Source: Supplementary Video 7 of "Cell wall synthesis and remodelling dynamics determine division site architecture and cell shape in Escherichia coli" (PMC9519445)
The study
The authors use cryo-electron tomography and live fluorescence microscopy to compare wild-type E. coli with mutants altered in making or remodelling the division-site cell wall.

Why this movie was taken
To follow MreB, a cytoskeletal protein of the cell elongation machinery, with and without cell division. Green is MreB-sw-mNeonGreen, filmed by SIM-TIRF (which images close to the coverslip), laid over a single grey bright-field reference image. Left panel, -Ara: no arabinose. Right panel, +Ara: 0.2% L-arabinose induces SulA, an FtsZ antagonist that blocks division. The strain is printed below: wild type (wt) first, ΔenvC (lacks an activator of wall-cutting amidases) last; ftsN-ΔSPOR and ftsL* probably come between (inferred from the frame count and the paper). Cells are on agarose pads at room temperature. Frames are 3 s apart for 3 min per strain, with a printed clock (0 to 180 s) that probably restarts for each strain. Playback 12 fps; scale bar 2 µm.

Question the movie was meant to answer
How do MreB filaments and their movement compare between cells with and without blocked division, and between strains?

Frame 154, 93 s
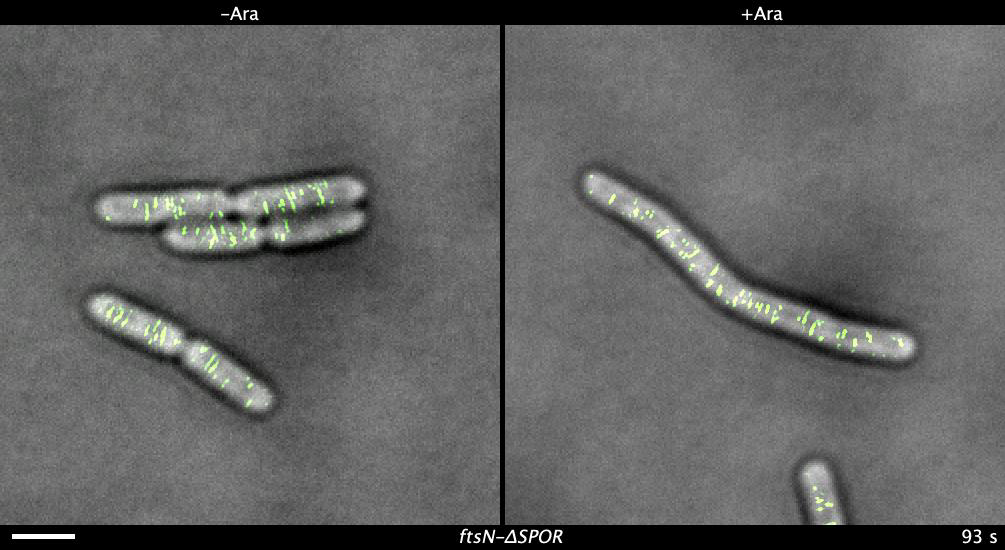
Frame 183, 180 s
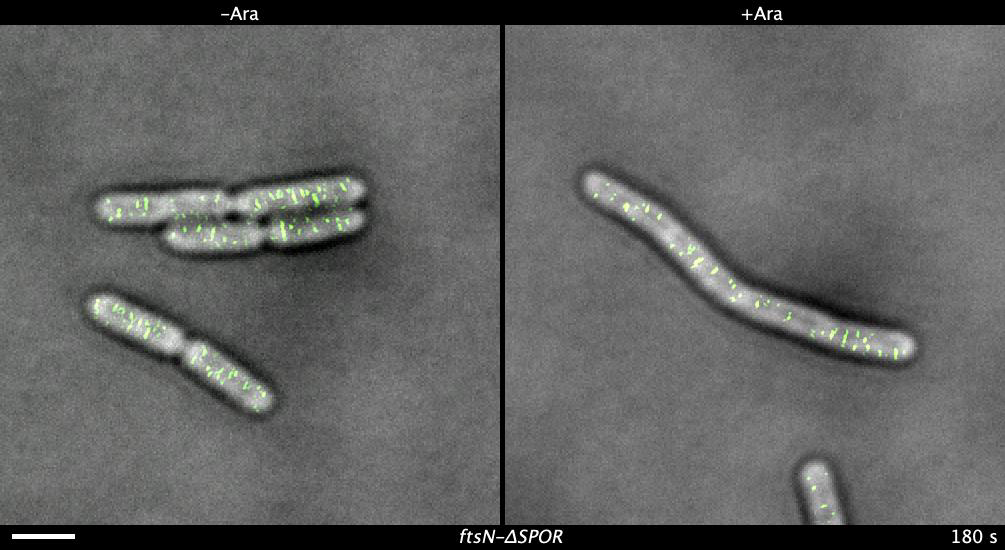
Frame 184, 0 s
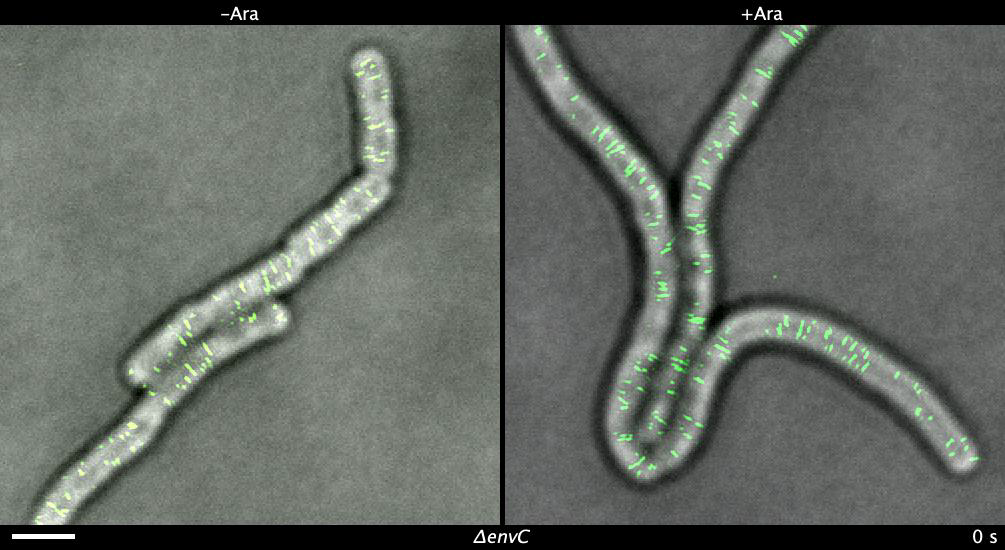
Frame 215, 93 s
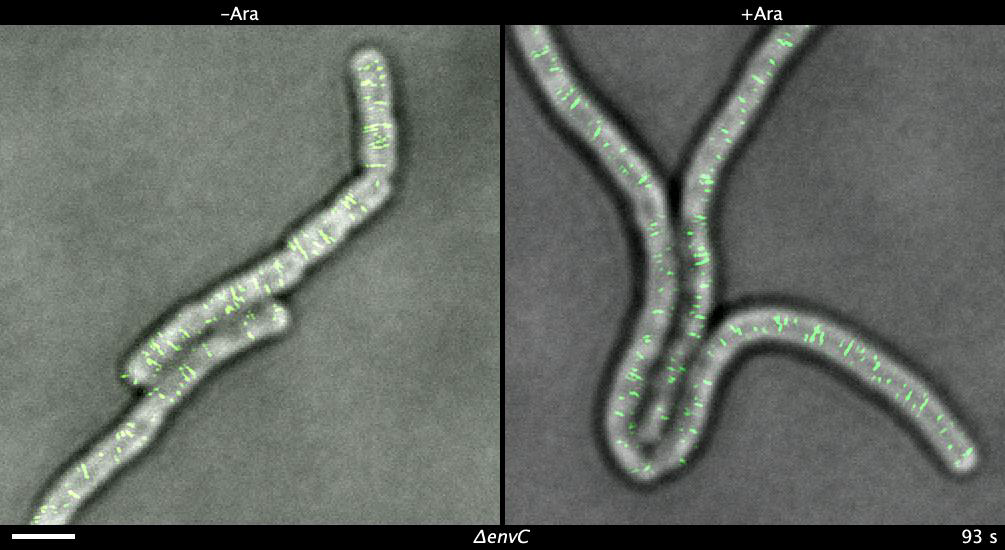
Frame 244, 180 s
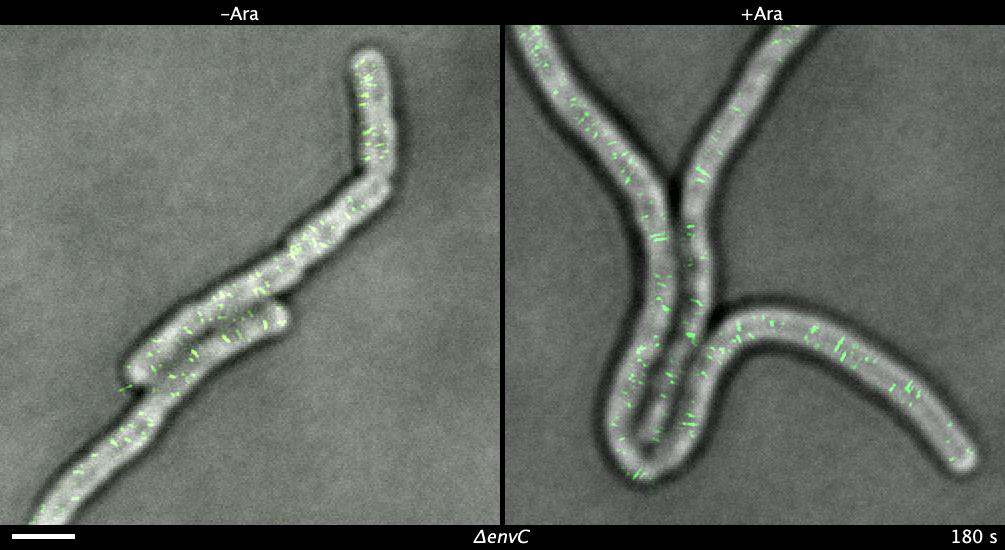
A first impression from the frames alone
Few MreB filaments travel in ΔenvC chains, and travel is common when division is blocked in the same strain. The notes put filaments moving more than 200 nm at about one in ten in the chains, against about three in ten in SulA-blocked ΔenvC and a quarter to two fifths elsewhere. The runs that do occur are only slightly slower. The difference is therefore in how many filaments are engaged, not in how fast an engaged filament goes. In other work MreB motion depends on wall synthesis, so one guess is that unsplit septa, which need FtsZ, hold back precursor or Rod enzymes, or that envelope stress in chains idles the scaffold. Blocking FtsZ would relieve either. Alternatives are poor SIM contrast, a chain that is not flat on the coverslip, and the fact that each case is a single field.

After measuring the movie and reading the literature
Blocking division sets more ΔenvC MreB filaments moving
In one movie field of E. coli chains lacking EnvC, 54 of 278 tracked MreB filaments travelled around the cell, against 150 of 462 in one field where division was blocked; the paper already plots this rise, and dividing wild-type cells cannot be told apart from the chains here.

First, what could not be tested. The movie has one field per arm, and the only other MreB movie has no SulA arm, so the contrast cannot be repeated outside this field. The proposed causes (precursor supply, unsplit septa, envelope stress) cannot be tested in these files.

MreB filaments circle the side wall of E. coli when their Rod complex is building wall. Within ΔenvC the reader's difference is there. In the chain field 54 of 278 tracks travelled more than 200 nm; in the SulA field 150 of 462 did. Fixed-time steps, three detection thresholds, and a measure without linking agree. Degrading the SulA panel to chain-like contrast did not remove it, nor did matching track length and brightness. The ratio is 1.7, not the threefold of the notes.

Several measurements narrow it. Uninduced wild type moved in 37 of 154 tracks, and after matching equals the chains. Wild type also rises with SulA, and the strain-by-SulA interaction is indistinguishable from zero. Only two of four strains rise in this movie. In Video 8 wild type is as immobile as ΔenvC, while ftsN-ΔSPOR moves freely under the same measure. Patches overlap widely between the two ΔenvC fields. Whether speed differs is unsettled: movers with SulA were 2.2 nm/s faster, with an interval reaching just below zero.

The paper holds the finding in stronger form. Extended Data Fig. 10f shows directional filaments per area rising in ΔenvC with SulA, n=27, p<0.01; Fig. 5b puts ΔenvC below wild type. The authors read the SulA result as competition between elongation and division, probably for lipid II.

That reading is less secure for ΔenvC than for ftsL*. ΔenvC makes septal wall slowly, yet its side-wall HADA labelling is not below wild type (Fig. 3c,f); the MurNAc probe appears low at both places (Extended Data Fig. 8). Simple diversion of precursor to septa would not predict few moving filaments there. Bulk growth of the MreB strains is similar, so slow growth is not an obvious answer. I therefore cannot tell the cause.

What the paper does not plot is the moving share of all filaments. In the ΔenvC fields spot density is about equal (3.5 and 3.2 per µm²) while movers per area rise from 0.9 to 1.5, which would fit idle filaments being engaged. It is one field per arm, and wild-type movers per area hardly change. PBP2(L61R), which raises moving MreB foci at unchanged speed, is the nearest precedent outside the source.

Verdict: the contrast within ΔenvC is seen at smaller size, its specificity is not, its cause is open, and it is in the source paper.

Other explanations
(a) Field-to-field variation: one field per arm, overlapping patches, wt differs 0.40 v 0.18 between movies. Could alone make the difference in this movie (25%), but hardly the n=27 plot.
(b) Contrast or noise: 0.51-0.54 after degrading, thresholds agree; 5%.
(c) Chain twisted or partly out of the TIRF field: filaments look sharp along the chain, but height was not measured; partial contributor, 10%.
(d) Unsplit septa or EnvC itself: interaction includes zero; neither shown nor excluded.
(e) Envelope stress idling the scaffold: untested.
(f) Slower growth of the chains: bulk growth curves of the MreB strains overlap (Extended Data Fig. 6d), which argues against a large effect.
(g) Arabinose or SulA acting apart from division: no arabinose-only control was found in the figures viewed or passages read; ftsN-ΔSPOR not rising (p=0.253) argues against a uniform effect; 10%.

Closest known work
PMC9519445 (source, opened): same strain, same contrast, replicated; it uses density per area. Left as new: only the per-filament share in one field per arm.
PMC6207328 (opened, passages): PBP2(L61R) raises directional MreB foci per area at unchanged speed and unchanged membrane MreB; same number-engaged logic, other cause.
PMC7089770 (opened, passages): bound PBP2 is immobile or persistently moving; A22 nearly abolishes the moving share; no division block, no ΔenvC.
PMC5061873 (not opened, title and opening only): FtsZ-deprived filaments.

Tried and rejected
Contrast, threshold, link-radius and track-length artefacts as the whole cause: rejected. Repeated frames: none. Drift over the 3 min: ΔenvC halves agree, 0.40/0.36 and 0.53/0.53. A ΔenvC-specific deficit: not supported (wt comparison, interaction, Video 8). My first statement that spot density falls with SulA in ΔenvC: weakened by the bright-field mask (3.5 v 3.2) and narrowed. My first 65% for competition as cause: lowered to 40% after opening Fig. 3 and Extended Data Fig. 8. A speed difference: CI includes zero. A check returned nothing; a check was cut short, and its missing ΔenvC and wt settings were run in a check.

